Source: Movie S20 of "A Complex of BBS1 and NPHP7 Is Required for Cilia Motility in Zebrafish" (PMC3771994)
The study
The authors inject morpholinos (MO) into 1-cell zebrafish embryos to knock down zbbs1, znphp7.2 or both, and examine the embryos, their pronephros (embryonic kidney) and their cilia.

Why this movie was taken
It belongs to a set comparing control, single and combined knockdown. This embryo received both MOs (caption: zbbs1 0.1 mM + znphp7.2 0.2 mM; the main text gives the two doses the other way round). It shows the anterior part of the pronephric tubule in a live 55 hpf Tg(βact:Arl13b-GFP) embryo, whose cilia are labelled with GFP (bright in this single greyscale panel). BDM was used to remove interfering signal from blood flow. Confocal imaging at 30 frames per second, replayed in real time; 60 frames, so about 2 s if none were dropped. No clock is printed. Scale bar 10 µm. Cyan arrows, present in the first frame but not the last, were added by the authors to point to individual cilia.

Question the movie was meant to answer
How, if at all, do cilia in the anterior pronephric tubule move when both genes are knocked down?

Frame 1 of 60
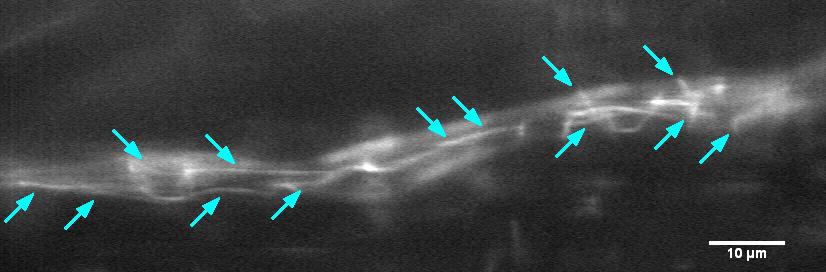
The pronephric tubule is a narrow epithelial tube whose cells project cilia into a shared lumen. In healthy zebrafish, tufts of at least 15 cilia on multiciliated cells are interspersed with single cilia, and their corkscrew-like beating, powered by axonemal dynein, drives fluid toward the cloaca (PMC1781496, PMC9844391); when it fails, fluid can back up and cysts form. Arl13b-GFP marks the ciliary membrane, so it reports where cilia are and how they are shaped, but not whether their dynein works; raising Arl13b can itself lengthen cilia, at least in Kupffer's vesicle (PMC5383854). bbs1 encodes a subunit of the BBSome, which traffics ciliary membrane proteins, and nphp7.2 is related to GLIS2, a transcription factor, so knocking down both tests whether two quite different inputs converge on cilia.

In this embryo the tubule has still built cilia: Arl13b-positive filaments run along the lumen, some traceable for well over 10 µm, although overlapping cilia could make one look longer. Most lie along the tubule axis, but toward one end some bend into a hook or a shallow loop and others point across the lumen. A sharp filament here could be still or beating, because a short exposure freezes rapid bends too. The hazier patches could be bundles, beating cilia or out-of-focus cilia; one frame cannot tell.

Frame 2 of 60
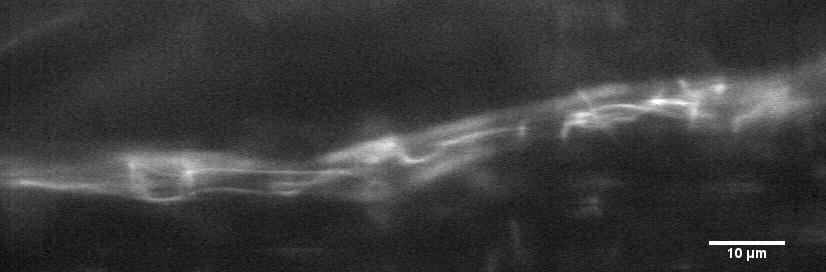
At least some cilia are moving, because they change shape within a single frame interval (about 33 ms). Near the hooked cilia, the shallow loop that sagged below the arched filament gives way to strands about 2 µm closer to it, with hazier strands gathered toward the hook, while the arch and the upright foot of the hook stay almost in place. Mid-tubule, the bright filaments have rearranged into a sharp, V-shaped bend, and a strand on its box-ward side has also shifted. Other axial filaments keep their positions, so drift of the embryo or a change of focus cannot easily explain this.

The likeliest cause is dynein sliding axonemal doublets to bend individual cilia, which would mean that the double knockdown has not abolished motility everywhere. Cilia pushed by moving neighbours or fluid remain possible. Two frames cannot give a beat frequency or wave direction, nor show whether the quiet cilia are immotile or merely caught at similar phases.

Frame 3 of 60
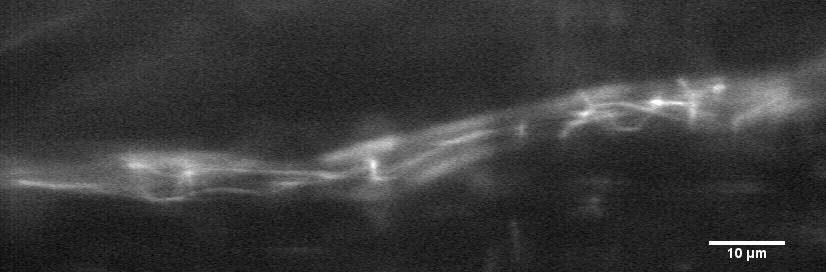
Cilia in several parts of the tubule keep bending, and one now appears to reverse, which favours active beating over a single passive push. Near the hooked cilia, the shallow loop that flattened in the last frame sags again, while the hook's foot swings from upright to oblique; the filament crossing the lumen nearby holds its place. Mid-tubule, the V-shaped bend is gone and a short, bright segment crosses the lumen about 5 µm away. If this is the same cilium, dynein-driven sliding could have carried the bend along its shaft at about 150 µm/s, but at this sampling a bend from another cycle, or a different cilium swinging into focus, would look similar. At the opposite end from the hook, one side of a box-like group of crossing cilia has also disappeared, so motility is not confined to one site.

The loop's return after two frames would fit a beat near 15 Hz, but 30 frames per second cannot exclude faster, aliased beating. Whether these movements are coordinated remains open.

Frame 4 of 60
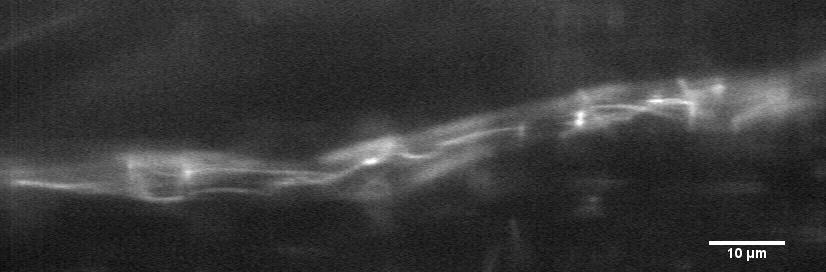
The cilia keep cycling through bends, and mid-tubule the waveform is now clearer: the steep bright segment has given way to a shallow S-shaped filament that climbs across the lumen, dips and continues along the axis. Dynein sliding doublets at different points along a shaft would produce such opposing bends, though this path, over 20 µm long, may join several cilia. Its brightest spot is probably overlap or a stretch of shaft tilted along the optical axis.

Near the hook, the loop has flattened again, so sag and flattening have alternated over four frames, strengthening the case for repeated beating. The missing side of the box-like group has also returned. The hook continues to change: its oblique foot fades and the bend above it condenses into a bright, compact spot, probably as the shaft tilts out of the plane. Sampling this close to the beat rate makes any bend speed unreliable, and faster, aliased beating remains possible. Many axial filaments still shift little, so motility may differ between cilia.

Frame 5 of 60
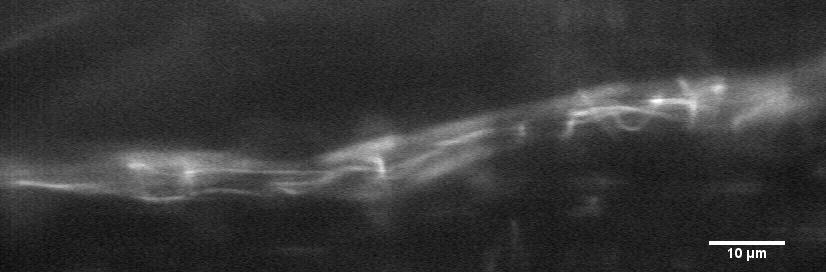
The cilia keep beating, but their local cycles are already separating. Near the hook, the loop sags again beneath the arch, and one side of the box-like group has vanished a second time, so both have returned to their frame 3 state. Mid-tubule, a bright segment about 3 µm long again turns across the lumen, although about 1 µm from its earlier place, so its return is less exact. The hook's compact spot has re-extended into an upright foot, as in frame 1 rather than the oblique foot of frame 3, which hints at a cycle nearer four frames. Such recurrence is best explained by dynein-driven bending, since passive jostling would rarely restore the same shapes.

For the loop and the box side, a two-frame cycle fits about 15 Hz, or 45 Hz if aliased, though five frames are few. Nothing here says whether the beat is slower than normal. The S-shaped path has changed into a low arch and the crossing segment, which either one strongly bent shaft or several overlapping cilia could produce.

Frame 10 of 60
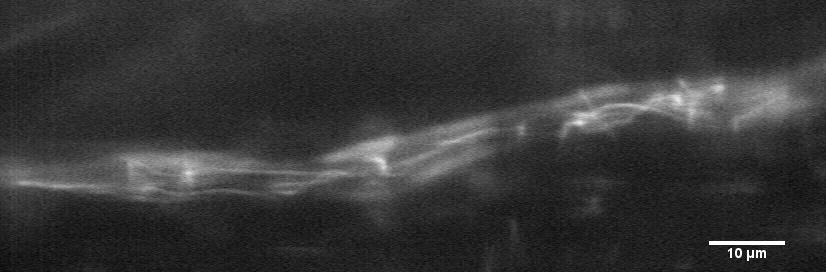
Cilia in this tubule keep beating, but they are not all on the same cycle. The loop near the hook sags and flattens in alternate frames throughout, and the moving side of the box-like group appears and disappears just as regularly; both fit about 15 Hz. The mid-tubule cilium differs. Its crossing bend contracts to a bright spot, reappears as a peaked arch, tightens into a kink, shrinks to a spot again, and by now has regained nearly its frame 5 shape. Similar shapes therefore recur there every two to three frames, which fits about 12 Hz or, aliased, about 18 Hz.

Other cilia add further rhythms. The hook's foot goes upright, oblique and compact before standing upright again at frame 9, a cycle near four frames. Between the mid-tubule bend and the box-like group, strands along the axis undulate and also nearly repeat after four frames, so not all axial filaments are quiet. The lower edge of the box rises by more than 1 µm. Differing rhythms argue against tubule-wide synchrony, although overlapping cilia could mix their cycles. Dynein-driven bending thus persists after the double knockdown, probably without a common phase.

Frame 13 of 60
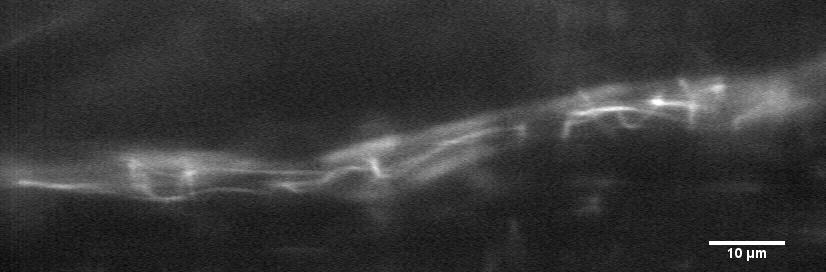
The mid-tubule cilium runs through another cycle of bends. Its crossing segment collapses to an intense spot, opens into a peaked arch, then crosses the lumen again with an S-shaped filament leading up to it. A crossing thus returns after three frames, where the previous gap was two to three, so the rhythm of about 12 or, aliased, 18 Hz still fits; the segment is straighter this time, so the sampled phase differs. The spot is probably a shaft tilted along the optical axis, as expected if the beat is not confined to one plane; pronephric cilia are known to beat in a corkscrew (PMC1781496).

Near the hook, the loop still sags and flattens in alternate frames. The hook's foot is oblique at one sag and upright at the next, so it follows a longer cycle than the loop. At the far end of the neighbouring arch, bright signal begins to condense into a compact spot. In the box-like group, the slanted side no longer alternates but stays visible in all three frames above a cup-shaped lower edge, so its beat is less regular. Dynein-driven bending thus continues at local rhythms, with no evidence of a shared phase.

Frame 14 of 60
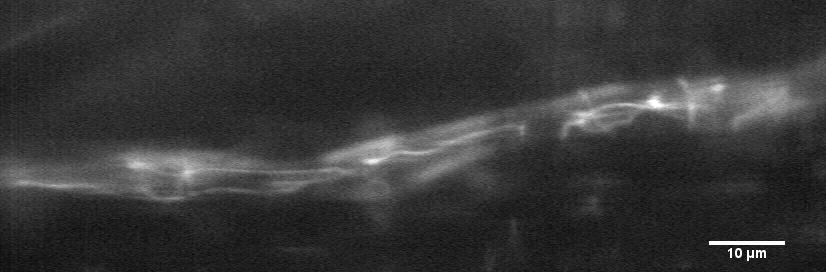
Near the hook, the bend beneath the arch changes position and shape along the shaft, as a dynein-driven wave would. The narrow loop, about 3 µm across, has become a broad bow spanning roughly 7 µm, with its lowest point about 4 µm closer to the hook's foot. A wave passing toward the foot is one reading, but at this sampling a bend from the next cycle, moving the other way, would look the same. The alternating flattening of this loop is therefore partly a bend that moves elsewhere along the shaft. The foot stays upright while bright strands gather beside it.

At the far end of the arch, a streak along the axis condenses into an intense spot, probably as that shaft tilts toward the optical axis or overlaps another. Mid-tubule, the crossing segment collapses to a spot with an S-shaped tail, much as it did five and ten frames earlier, and the box-like group loses its slanted side while its lower edge becomes shallower. Several cilia thus remain motile after the double knockdown, though neither wave direction nor fluid transport can be read from this.

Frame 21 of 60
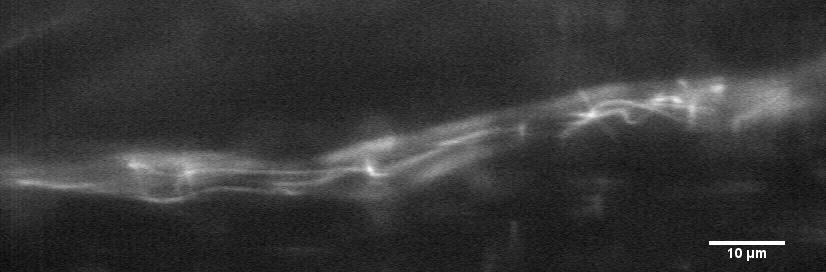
The mid-tubule cilium repeats a series of bends, which reveals its rhythm more clearly. Its bright spot opens into a peaked arch, tightens into a kink, then becomes an arch with an S-shaped descent before crossing steeply; spot, arch and kink return in that order, each five frames after its earlier appearance. Two beats per five frames gives about 12 Hz, or three, aliased, about 18 Hz; one slow 6 Hz beat is less likely.

Near the hook, broad bow and narrow loop still alternate in step with a two-frame cycle. The neighbouring arch rises and falls with the hook's foot instead, repeating about every four frames. The intense spot at the arch's far end stays compact for about six frames and then opens into a short bar, so that stretch of cilium either moves far more slowly or beats close to the frame rate. The box-like group breaks strict alternation: its slanted side stays visible for two successive frames and then resumes alternation with the opposite parity. Dynein-driven beating therefore persists after double knockdown, with several local rhythms.

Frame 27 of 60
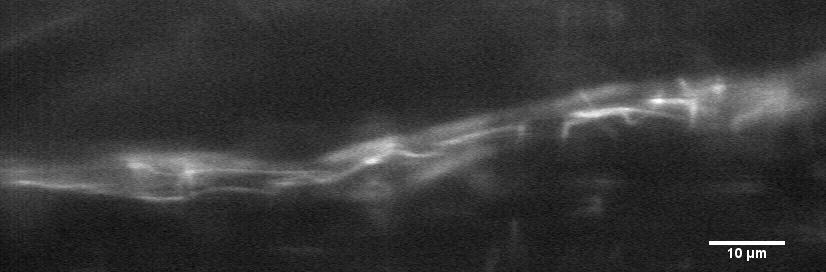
The mid-tubule cilium keeps up a steady five-step sequence, as a regular dynein-driven beat would. From its kink it becomes an arch with an S-shaped descent, a steep crossing segment, a flattened bright spot and a peaked arch, then returns to the kink and the S-shaped descent. A further five-frame recurrence supports about 12 Hz or, aliased, 18 Hz. A second strand overlaps it on the side toward the box-like group and undulates about every three to four frames, so two cilia with different rhythms probably share this stretch.

Near the hook, narrow loop and broad bow still alternate, but successive narrow-loop frames are not equivalent. The hook's foot is oblique beneath a raised arch, then upright below a lower arch, then oblique and upright again. A cycle close to four frames would fit a cilium beating near 8 or, aliased, 22 Hz, distinct from the loop, although mechanical coupling between touching cilia could also produce it. The streak at the arch's far end hardly changes meanwhile. The box-like group no longer repeats every five frames. Rhythms therefore differ even between close neighbours.

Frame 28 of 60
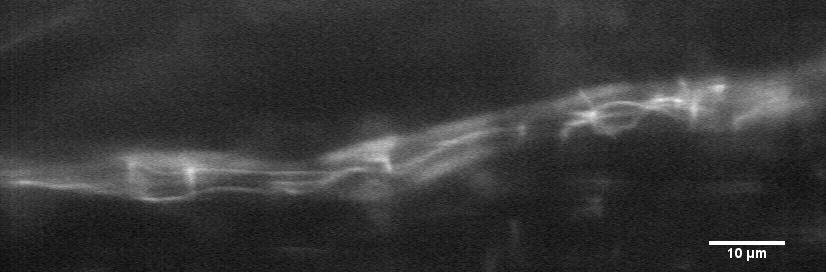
The mid-tubule cilium stays on its rhythm, taking the step its five-frame cycle predicted. The continuous S-shaped path breaks up: its bright rising limb and far descent disappear, leaving a low arch and a separate bright segment, about 2 µm long, turned steeply across the lumen. Dynein-driven bending probably swung part of the shaft across the tubule and tilted the rest out of focus, although the arch and segment may belong to different cilia. Crossing segments also appeared at frames 3 and 13, whole multiples of five frames earlier, so this beat has probably kept time for about 0.8 s. That still cannot separate 12 from an aliased 18 Hz.

Near the hook, the narrow loop becomes a broad bow again, about 6 µm wide, and strands gather beside the foot, while the box-like group regains its slanted side and a rounder lower edge. Each site thus continues to beat, but their simultaneous changes do not establish coordination or effective fluid transport.

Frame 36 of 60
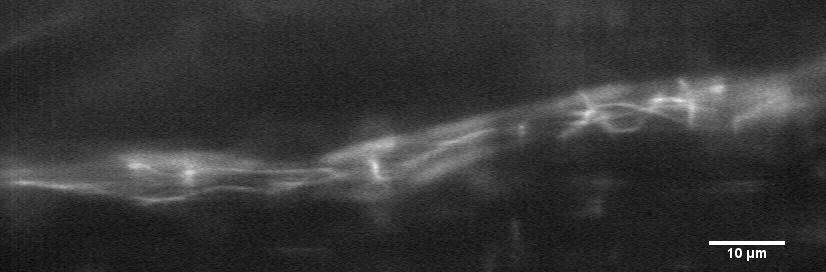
The mid-tubule cilium continues its ordered cycle of bends, as a sustained dynein-driven beat would. Its crossing bend returns after five frames, and its kink does too, so the 12 Hz or aliased 18 Hz estimate still holds. The match is not exact: the current kink is more upright, about 3 µm tall, and has lost the rising limb that led into it last time. The overlapping strand on its box-ward side keeps a different rhythm and may supply that limb; slow drift of the beat against the camera is another possibility.

Near the hook, the larger loop is now on the frames that held the broad bow, and the two-frame alternation persists. The hook's foot stands upright at 30 and 34 and is oblique in between, so its cycle near four frames continues. The bright end of the neighbouring arch is not on that cycle: it passes from bar to compact spot to raised hump and back to a low bar over about seven frames, a slow or strongly aliased movement of its own. The box-like group's slanted side shows most clearly at 31, 33 and 35 and is now lost, so it has switched from even to odd frames. Motility persists after double knockdown, but coordination remains undemonstrated.

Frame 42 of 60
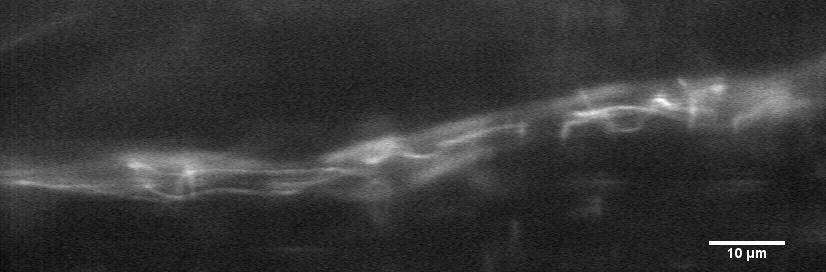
The mid-tubule cilium completes about two more beats in its established order, as a stable dynein-driven rhythm would. Its kink opens into an S-shaped path, crosses steeply, tightens to a bright bend, rises as an arch, kinks again and returns to an arch whose far end descends. The kink after five frames regains the rising limb missing last time, so individual cycles differ, as they would if another cilium overlaps here at its own pace.

Near the hook, a loop about 5 µm wide now appears on the frames that earlier held the broad bow, while the intervening frames show nearly flat strands instead of a narrow loop. This exchange favours slow slip from exactly 15 Hz. The hook's foot alternates between oblique and upright at successive loops, which continues its four-frame pattern. The bright end of the neighbouring arch condenses from a bar to a spot and begins to open again. In the box-like group the slanted side still appears every second frame, and from 39 the lower edge rises by more than 1 µm before settling into a cup, as it did once early on. The double knockdown therefore leaves these local beats sustained, with fluid transport untested.

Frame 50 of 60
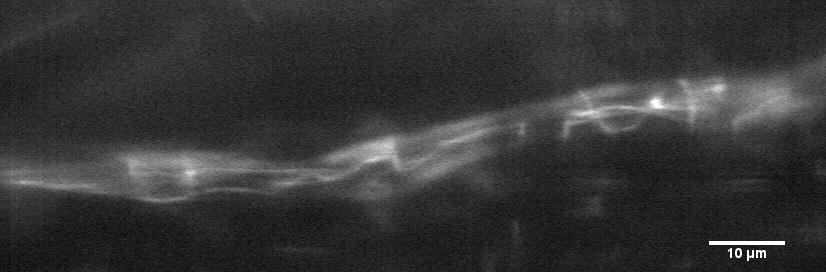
The mid-tubule cilium holds its dynein-driven rhythm, now for about 1.6 s. Its arch with an S-shaped descent returns after three frames and again after two, with a steep L-shaped crossing about 3 µm tall between them; a second crossing and a bright bend then lead to a peaked arch with a steep descent. The peaked arch near the start of the interval recurs seven frames later: about three beats near 12 Hz, or four near an aliased 18 Hz. The match is inexact, so small drift or waveform variation remains likely.

Near the hook, the loop beneath the arch keeps its two-frame alternation and is now deeper and wider than four frames ago, and the foot again stands upright at 46 and 50. The arch's bright end has spread into a bar and condensed into a spot again, about ten frames after its last spot. In the box-like group, the slanted side switches from odd to even frames after showing in two successive frames. Either a beat slipping slowly away from 15 Hz or an irregular beat would explain this. Locally different rhythms thus persist after double knockdown; whether they drive flow is untested.

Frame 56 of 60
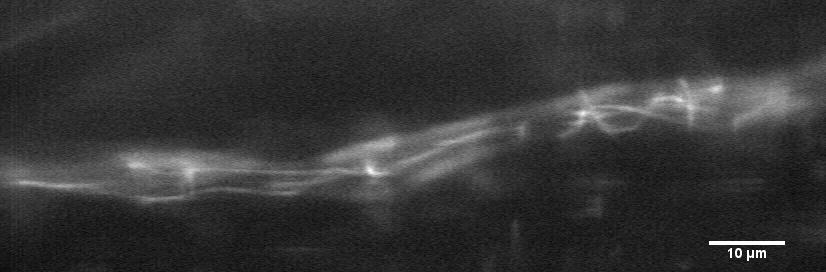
The mid-tubule cilium completes another full five-frame cycle, as expected of a stable dynein-driven beat. Its arch with a steep descent tightens to a bright bend, passes through an S-shaped path, a steep crossing about 3 µm tall and a flattened spot, then returns to the arch and the bend. This still fits 12 or, aliased, 18 Hz.

Near the hook, the loop beneath the arch keeps its two-frame alternation, while the foot goes upright, oblique, upright, oblique at successive loops, supporting about 8 or aliased 22 Hz for that cilium. The neighbouring bright spot instead holds for four frames, then opens into a raised hump over three. Such gradual unfolding, seen several times now at intervals of roughly 0.3-0.5 s, suggests a slow bend, or a fast beat near the 30 Hz frame rate. The box-like group's side is back on odd frames, so its beat is irregular rather than slipping steadily. Motility therefore persists with cilium-specific rhythms, and flow remains untested.

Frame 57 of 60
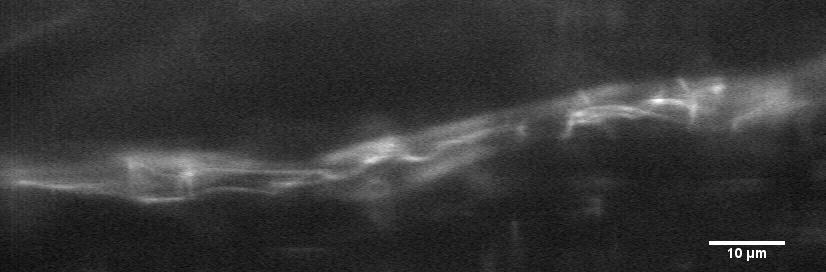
The mid-tubule cilium takes the next step of its five-frame cycle, as a regular dynein-driven beat would. Its tight, bright bend unfolds into an S-shaped path that dips, climbs across the lumen and descends to rejoin the axial filament. Next to the former bend, the path now lies roughly 2 µm across the lumen from where it was. The brightness spreads along the rising limb, probably because more of the shaft has tilted into the focal plane, although overlapping cilia could contribute. A similar S-shaped path closed the interval at frame 27, six cycles ago, so the rhythm has held for about a second.

Near the hook, the loop beneath the arch collapses into nearly flat, bundled strands, the foot steepens and the neighbouring spot barely changes. The box-like group regains its slanted side, again on an odd frame. Beating thus continues at each site after double knockdown, without showing coordination or flow.

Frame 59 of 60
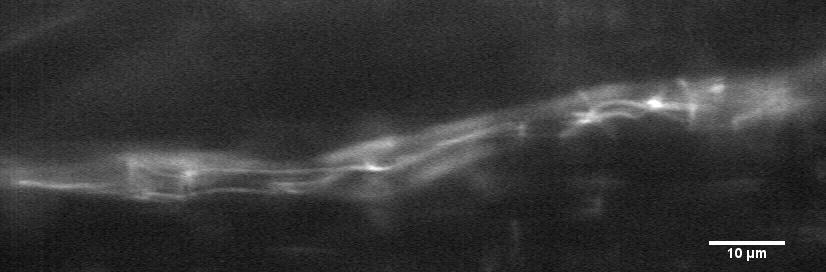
The mid-tubule cilium advances two more steps through its five-frame cycle, as sustained dynein-driven bending would produce. Its S-shaped path gives way to a steep crossing segment about 2-3 µm long, which then lies down into a flattened bright spot continuous with the axial filaments. The order matches earlier cycles, so the rhythm has held almost to the end of this roughly 2 s record, still at 12 or, aliased, 18 Hz.

Near the hook, a loop about 6 µm wide opens beneath the arch and vanishes again, keeping its two-frame alternation. The foot is upright at this loop, as alternation predicted, then turns oblique, supporting its four-frame pattern, and the neighbouring bar condenses into a spot again. The box-like group loses its slanted side and regains it on an odd frame, while its lower edge begins to rise toward the lumen.

Double knockdown therefore leaves several cilia here motile, with differing local rhythms. Whether their beat is weakened, or their coordination or flow impaired, needs comparison with controls and a flow assay.

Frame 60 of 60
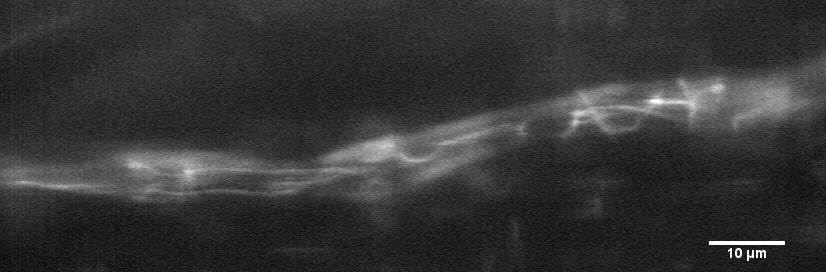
The mid-tubule cilium moves into the next step of its five-frame cycle, as a dynein-driven bend would. Its flattened bright spot disappears, and a shallow trough opens about 5 µm closer to the hook, below a hazy crest. This resembles the arch with a descent that followed the spot in the last cycle, although the rising side is blurred. The shaft there has probably left the focal plane or moved during the exposure.

Near the hook, a loop about 7 µm wide reopens beneath the arch, and the foot is again oblique, as its four-frame pattern predicted. The neighbouring bright spot stretches into a bar, while the box-like group loses its slanted side on an even frame.

The record thus ends with motile cilia and no sign of arrest after double knockdown. Many axial filaments still barely shift, so motility may be uneven, but some may beat out of view or in depth. Reduced beat, coordination or flow cannot be judged without controls.

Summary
Cells lining the pronephric tubule project cilia into a shared lumen; in healthy zebrafish, dynein bends motile cilia in a corkscrew to drive fluid toward the cloaca (PMC1781496). After double knockdown, this tubule still has Arl13b-positive cilia, and several change shape repeatedly from the first 33 ms interval to the end (about 2 s). Recurring, ordered shapes make dynein-driven beating more likely than passive jostling.

The mid-tubule cilium repeats its bends about every five frames, fitting 12 Hz or, aliased, 18 Hz: a steep crossing at 0.13 s (frame 5), a continuous S-shaped path at 0.87 s (frame 27), a peaked arch with a steep descent at 1.63 s (frame 50) and a shallow trough at 1.97 s (frame 60). A strand overlapping it toward the box-like group undulates near 9 or, aliased, 21 Hz. Near the hook, a loop alternates every two frames, near 15 Hz or an alias, while its shape drifts; the hook's foot and the arch share a rhythm near 8 or 22 Hz; and the arch's far end condenses into a spot at intervals of roughly 0.3-0.5 s. The box-like group alternates irregularly. Between these sites, many filaments barely shift. No arrest of the moving cilia is visible, and no shared rhythm emerges.

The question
The movie answers in part. Some cilia in the anterior tubule clearly still move when both genes are targeted, so motility is not abolished: frames 1-5 establish fast motion and recurrence, frames 21-27 show the mid-tubule sequence repeating, and frames 50-60 show that beating persists. But beating is patchy. Periodic change at 5 Hz or faster is detectable along about half of the visible tubule, against nearly all of it in the study's anterior control (Movie S1), about 80% in a control-morpholino tubule (S13, mid-tubule) and nearly all in a low-dose nphp7.2 morphant (S18, mid-tubule). In the posterior tubule of a combined morphant (S21) it is lower still, under 20%. Most of the authors' arrows also point at or near filaments that change little. Motility therefore looks reduced and uneven rather than lost.

This rests on one movie per condition, with different tubule levels, brightness and focus, so quiet filaments could still be moving in depth, and a cilium beating at the frame rate would look still. At 30 frames per second true frequencies are ambiguous, so the movie cannot show whether moving cilia beat more slowly, nor whether fluid moves. More embryos and evidence of knockdown efficiency are needed, since residual protein could sustain beating.

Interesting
1. Nearby cilia keep different apparent rhythms: about five frames mid-tubule, three to four for the strand overlapping it, two for the loop and nearly four for the hook's foot. This could mean weak coupling or different cell types, but cilia in the control movies also show several apparent rhythms, so it need not result from knockdown. I am fairly confident that the patterns differ, but not of the true frequencies. Imaging above 200 frames per second in controls and knockdowns, with phase maps, would test it.

2. Quiet axial filaments lie beside beating cilia, and the fuller motion in controls makes real loss of motility in some cilia plausible. They could instead be mechanically confined or beating out of view, and mosaic knockdown could leave some cells less affected. Confidence is moderate. Fast volumetric imaging with mosaic labelling and a morpholino tracer, plus mutants, would separate these.

3. The mid-tubule cilium repeatedly condenses into a bright spot and then unfolds, suggesting that its beat leaves the focal plane, as a corkscrew beat would. Overlap with the neighbouring strand is an alternative, so confidence is moderate. Three-dimensional tracking of sparsely labelled cilia would test this; tracer beads or dextran clearance would show whether the waveform drives flow.

